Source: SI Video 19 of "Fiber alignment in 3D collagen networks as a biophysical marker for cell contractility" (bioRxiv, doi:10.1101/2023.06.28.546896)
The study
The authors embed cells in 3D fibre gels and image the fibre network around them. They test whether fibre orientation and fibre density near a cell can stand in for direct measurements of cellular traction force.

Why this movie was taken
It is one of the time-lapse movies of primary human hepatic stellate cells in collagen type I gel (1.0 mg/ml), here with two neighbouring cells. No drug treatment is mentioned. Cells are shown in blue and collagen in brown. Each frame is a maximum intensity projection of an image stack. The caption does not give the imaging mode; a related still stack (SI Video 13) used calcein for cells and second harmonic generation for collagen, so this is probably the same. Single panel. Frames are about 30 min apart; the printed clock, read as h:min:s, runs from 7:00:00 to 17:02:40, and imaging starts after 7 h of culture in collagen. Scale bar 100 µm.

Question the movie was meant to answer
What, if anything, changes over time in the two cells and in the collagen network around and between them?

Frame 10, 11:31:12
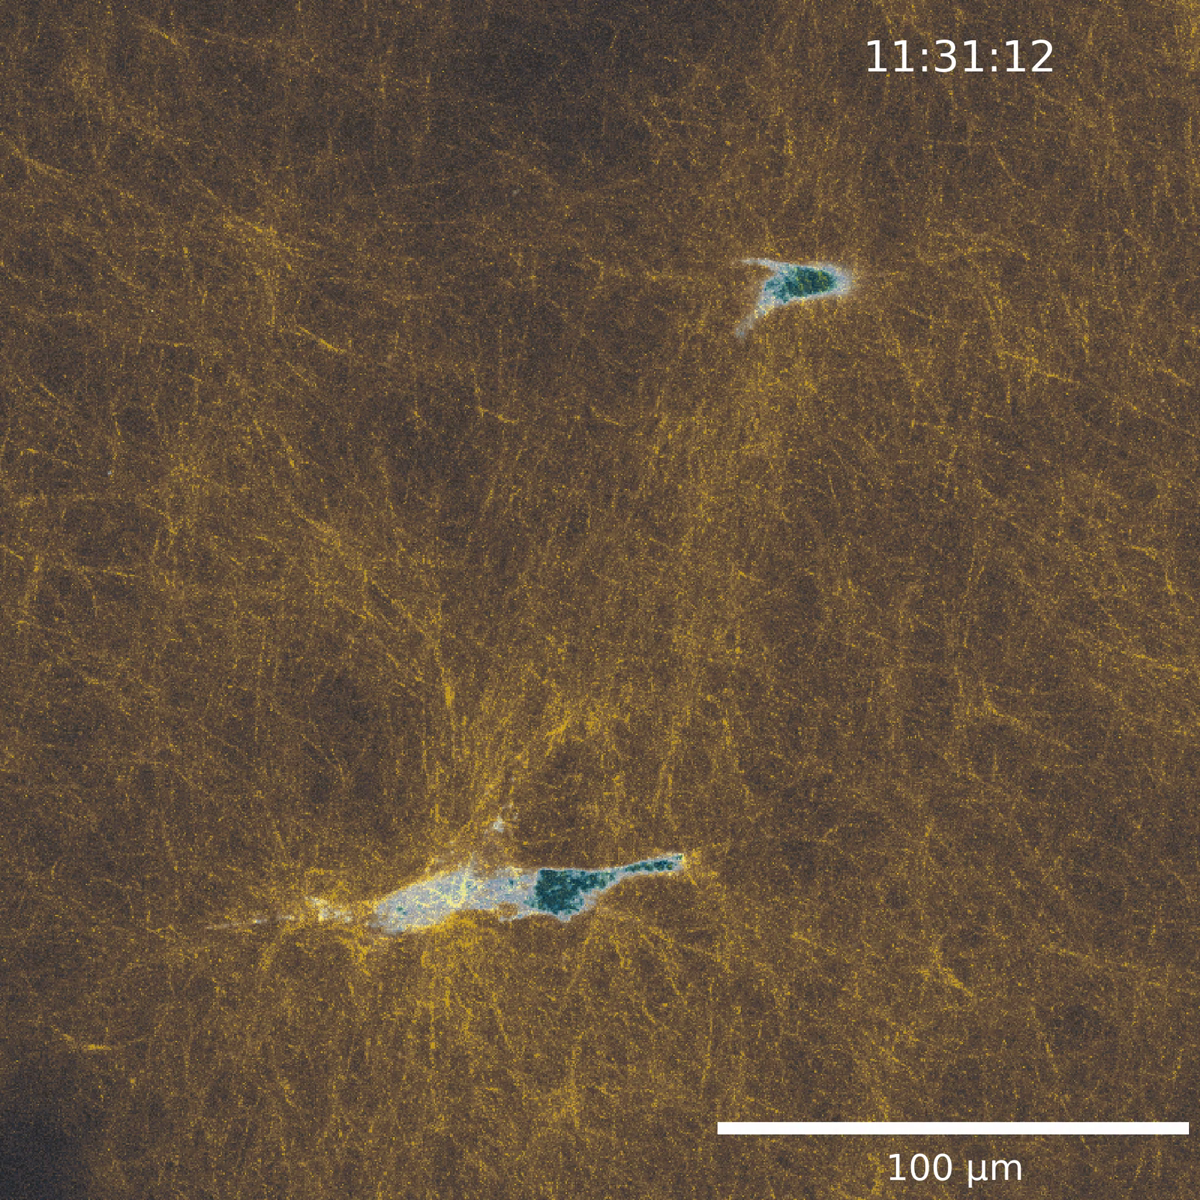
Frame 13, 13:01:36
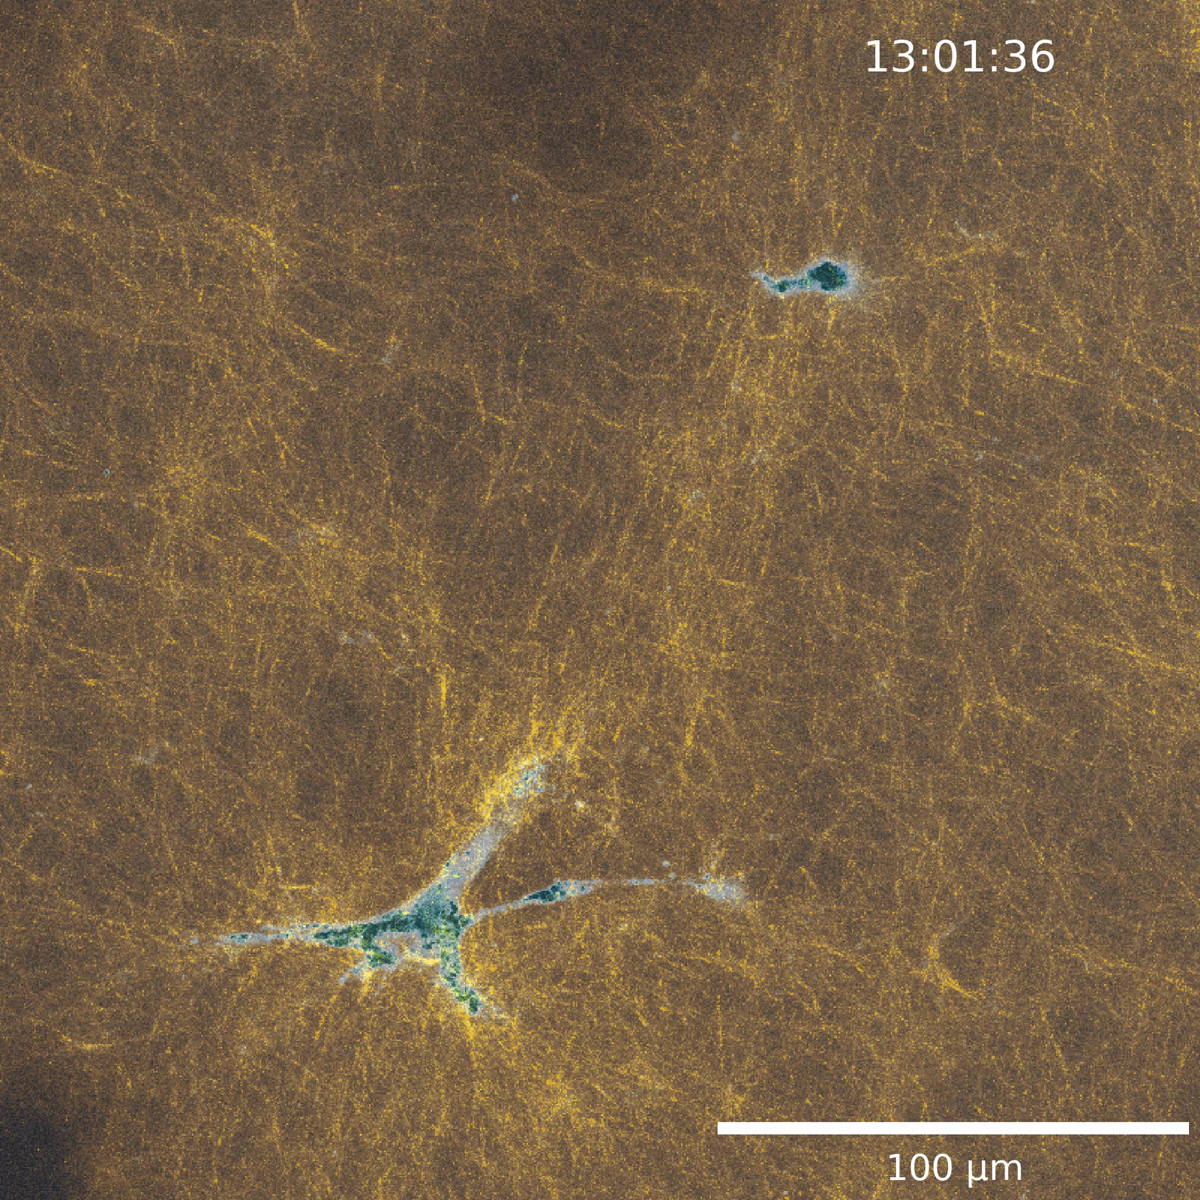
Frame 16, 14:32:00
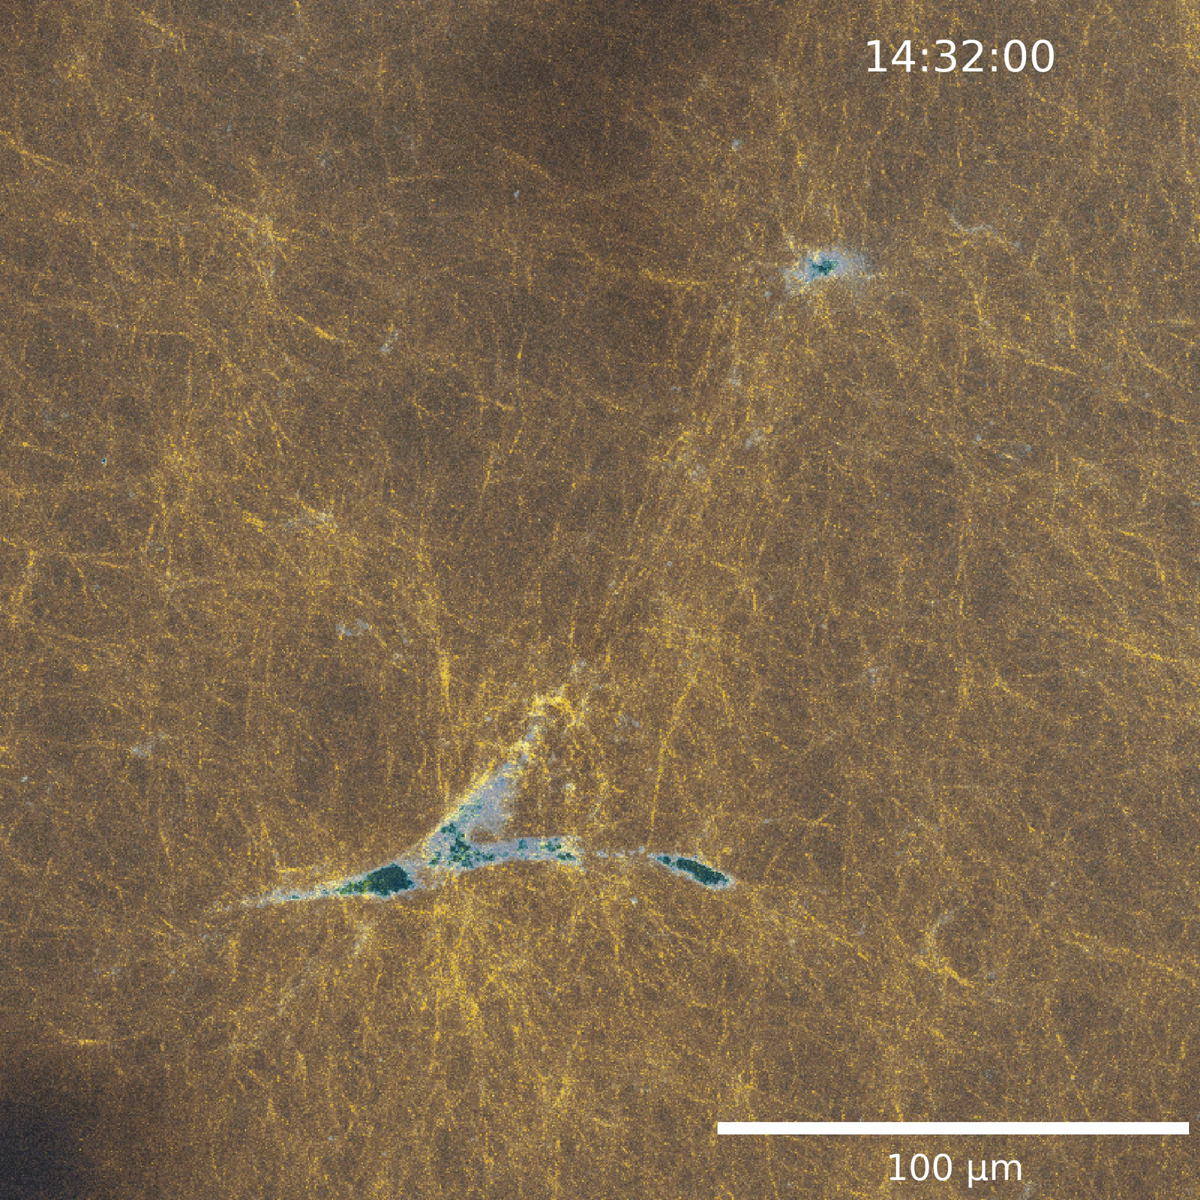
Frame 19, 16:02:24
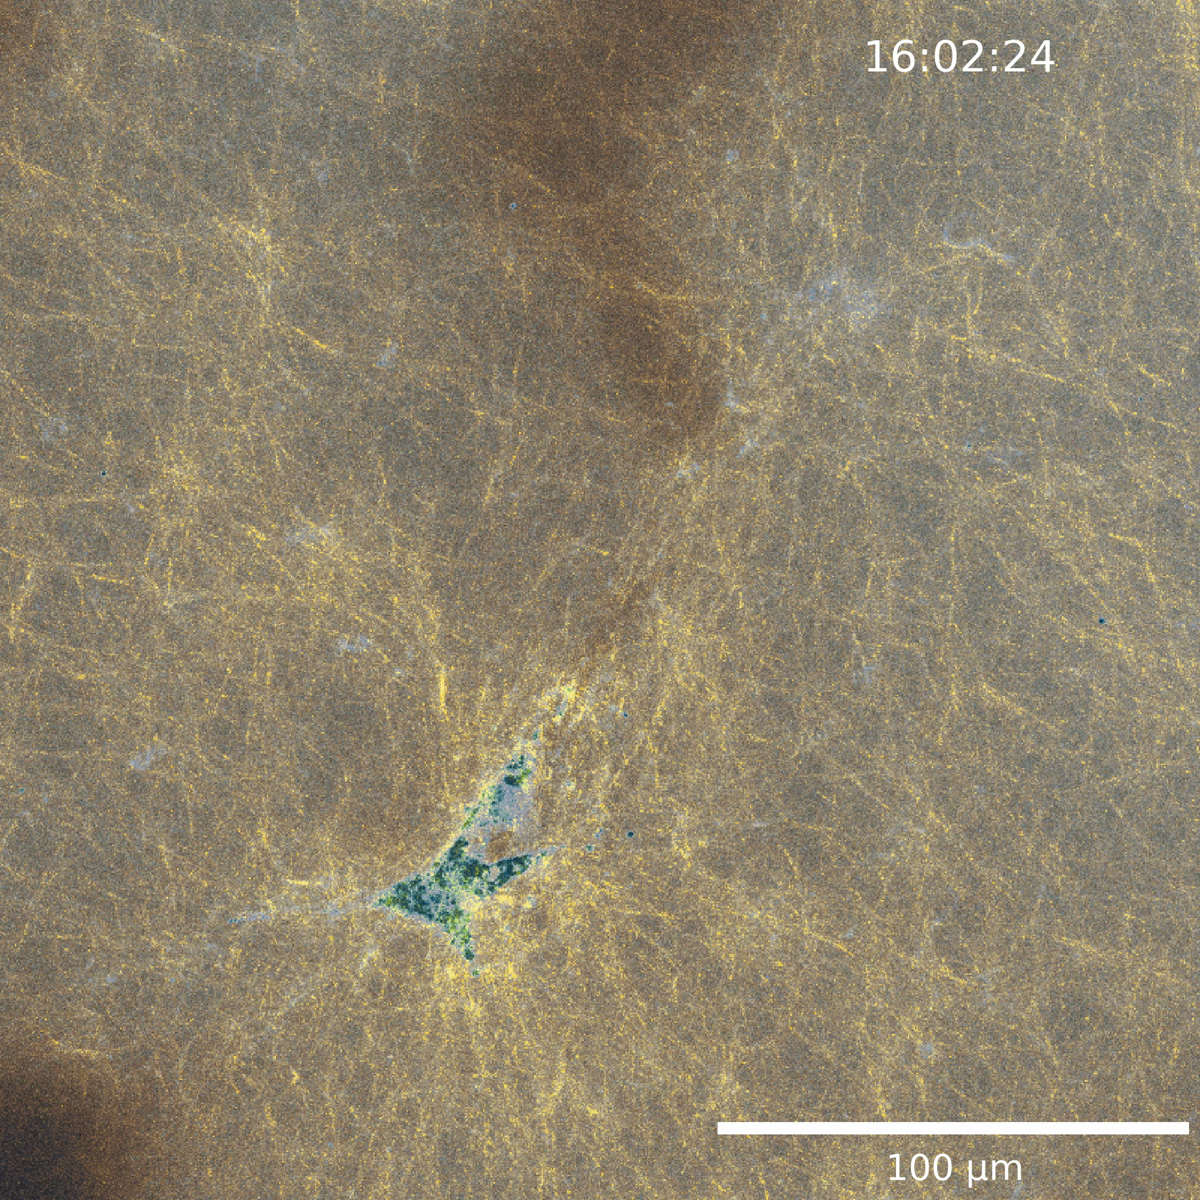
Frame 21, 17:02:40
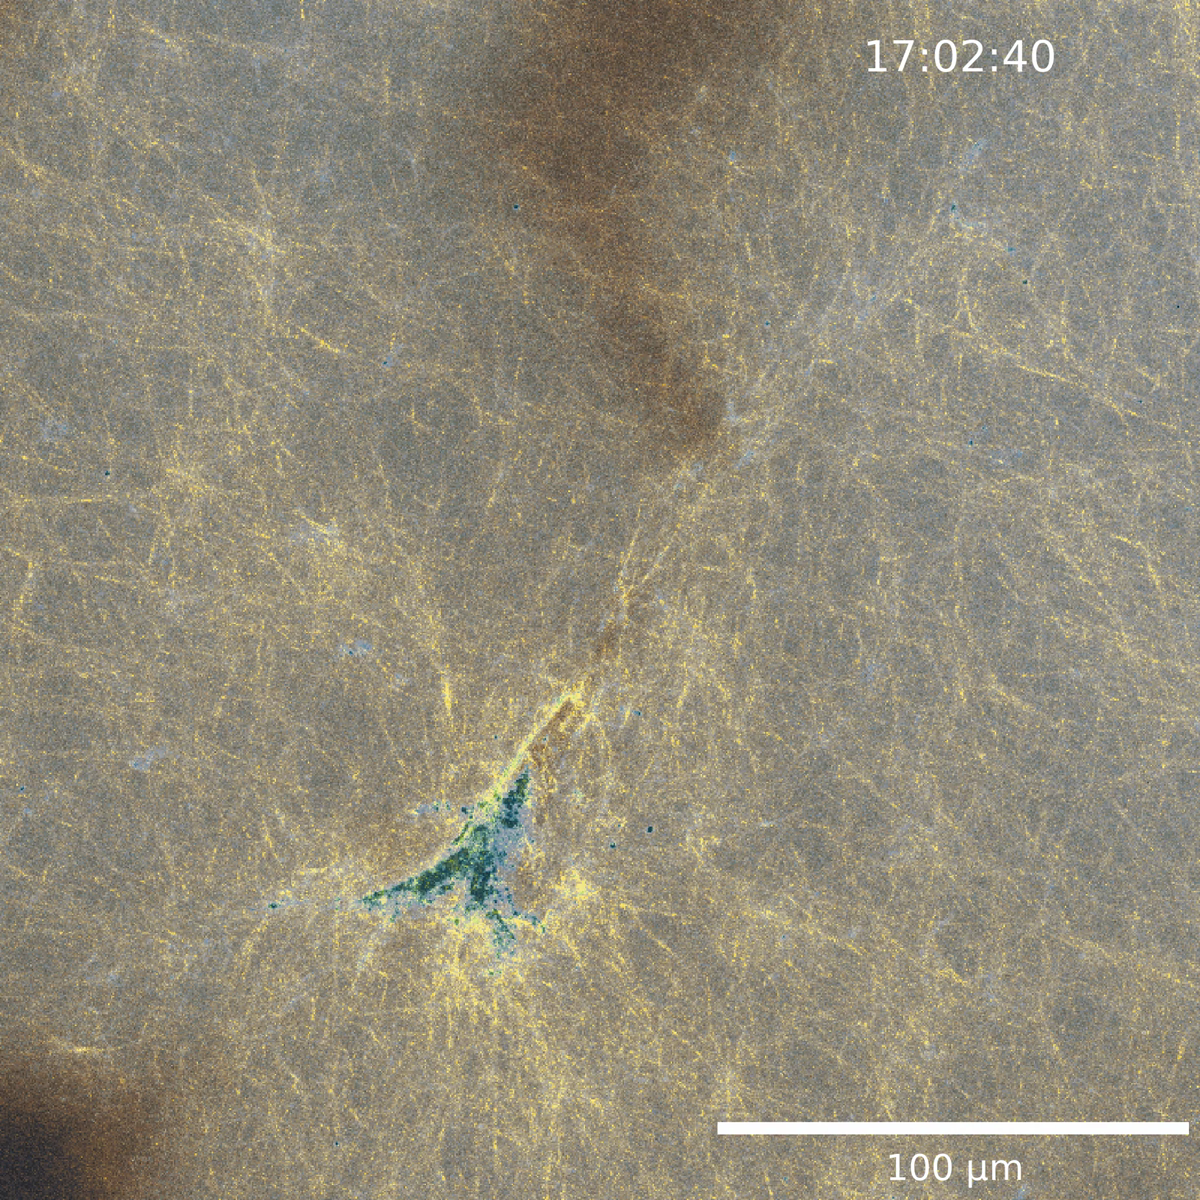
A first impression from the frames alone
A compact mass of cytoplasm moves out along a thin thread and is later recovered. Seen: a bead sits along the limb at 13:01, is gone at 13:31 as the limb end brightens, and the end becomes a compact elongated body joined by a faint beaded thread at 14:02-14:32. A thick process then grows along the thread, the two merge by about 15:32, and the limb is pulled in by 16:02. Inference: contraction may have squeezed cytoplasm outward, or this was a failed attempt by the cell to relocate, possibly with near-fragmentation and rejoining. Whether the nucleus or organelles went along is unknown.

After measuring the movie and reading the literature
Stretched cell arm thins, then rejoins its tip
In one of the two independently filmed stellate-cell fields, one arm of one cell thinned to a barely visible thread with a compact end, then thickened from the base, met that end and pulled back; that cytoplasm was shipped outward is not shown, as the end lay at the edge of the imaged volume.

Two tests count against the first reader's title. The tether is no better than control paths at 13:31-14:32, and the outward trip rests on two frames half an hour apart. The event was seen once, in one limb of one cell, and in 0 of 1 other filmed field.

What is seen is still real. At 12:31 the right-hand limb of the larger stellate cell already ends in a dense swelling. By 13:01 it has thinned, with a 12 um bead part-way and a pale end-foot. At 13:31 the bead is gone, the end is compact, and only a faint beaded line lies between it and a short stump by the soma. A thick process then regrows from the soma. The gap falls from 38 to 26, 17 and 5 um, the two are one object at 15:32, and the limb is pulled in by 16:02. Meanwhile the cell builds a strong diagonal limb, so a change of preferred limb is the simplest account; its cause is untested.

That a mass moved out is not shown. The end was dense before the bead appeared, and the stump would fit the bead having gone inward. Colours are nonlinear and the background rises, so brightness cannot balance a transfer.

SI Video 17, a 3D rendering of the same stacks, shows the end separate above threshold at 13:01-15:02. Matching both videos through the box corners puts the end at about the top face of the volume, so cropping in depth may alter its apparent size. This evidence is mixed: the body's centroid fits lower with time (0.99 to 0.77 at 13:31-15:02), but its extreme tip stays near the top until 15:02, and some fitted heights exceed 1, which gauges the error. A dark core in the render suggests a cut face, but not in every frame.

A real pinching-off with refusion is not excluded. A separate cell is unlikely, as the end is the limb's own tip in earlier frames. No nuclear, membrane or myosin marker is present.

The paper contains the event in its videos but does not describe it in the passages read; SI Fig. 10 and Fig. 5 do not plot it. Continuous extension and retraction on the spot is known for fibroblasts in collagen. In neurons, waves run to the tip, enlarge it, and the tip draws back to merge. What is left as new is one such case in a stellate cell. Images every 2-5 min in a taller stack, with photobleaching of the end, would decide.

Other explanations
1) Depth cropping adds to the apparent gain at the end. For: it lies at about the top face; frames 13-17 all fit near 1 within error; its area keeps rising after the bead has gone (43, 50, 53, 56 um2; 3D area 294, 429, 501, 561 px at frames 13-16). Against: pale at 13:01 and denser at 13:31 at about the same fitted height; 3D area falls to 451 px at frame 17 while the MIP area still rises; tip height does not clearly fall before frame 18; fits at frames 9 and 12 are poor (residual 8.5 and 11.6 px). About 40% as a substantial contributor. 2) Travelling bulge, as in neuronal actin waves. For: the bead's blue index (2,446) disappears as the tip's rises to 2,976, and about 1 um/min would do. Against: two frames, nonlinear colour map, stump near soma, continued growth without a bead, cropping. About 20%. 3) Real pinching-off and refusion. For: the 3D mask shows the end separate at frames 13-17, and the thread test fails at frames 14-16. Against: faint beaded line by eye, and a thread below the Yen threshold would look the same. About 10%. 4) Separate cell or debris: about 3%, since the end is the limb's own tip in earlier frames and merges at 15:32. 5) Nucleus moving out: body only 4 um wide, broad soma left behind; no marker; about 2%. As a background cause, photodamage or dye loss cannot be excluded: the neighbouring cell fades after 13:31 and background rises (a check and the supplied frames). Percentages overlap and are judgements.

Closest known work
Nearest opened: PMC5741660 (passages). Neuronal actin waves move from soma to tip at 2-3 um/min, enlarge the tip, and the tip retracts 15-20 um toward the incoming wave and merges. Same: bulge on a thin process, enlarged tip, tip drawing back to meet an advancing swelling. Differs: hippocampal neurons on flat substrates, actin or membrane labels, fast imaging, no loss of the process. PMC2764386 (passages): human ocular fibroblasts in 3D collagen continuously extend and retract protrusions on the spot with little net migration; same general behaviour, no bead or thread in passages read. Abstracts only: PMC4805541, actin waves widen the neurite shaft; PMC6527375, dendritic processes of stellate cells in 3D collagen depend on Rac1; PMC6342997, cancer cells moving on fibroblast protrusions, a different process. Left as new: only one limb of one stellate cell in 3D collagen showing a compact end nearly cut off for about 2 h and then rejoined.

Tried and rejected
Cross-frame brightness as mass: rejected, display scaling and background change. Automatic thread test: finds the connection at 13:01 and 15:02, fails at 13:31-14:32. Detached-component scan in SI Video 18: it flags components at frames 11-20, but these come from a paling, fragmented soma mask, so the count was not used. Small-cell depth fits: unreliable (residual up to 16 px, partial masks). Tip depth at frames 9 and 12: poor fit. Blue-index balance between bead and tip: suggestive, rejected as proof because the colour map is nonlinear. Could not be run: photobleaching, faster sampling, raw stacks, nuclear or myosin markers.

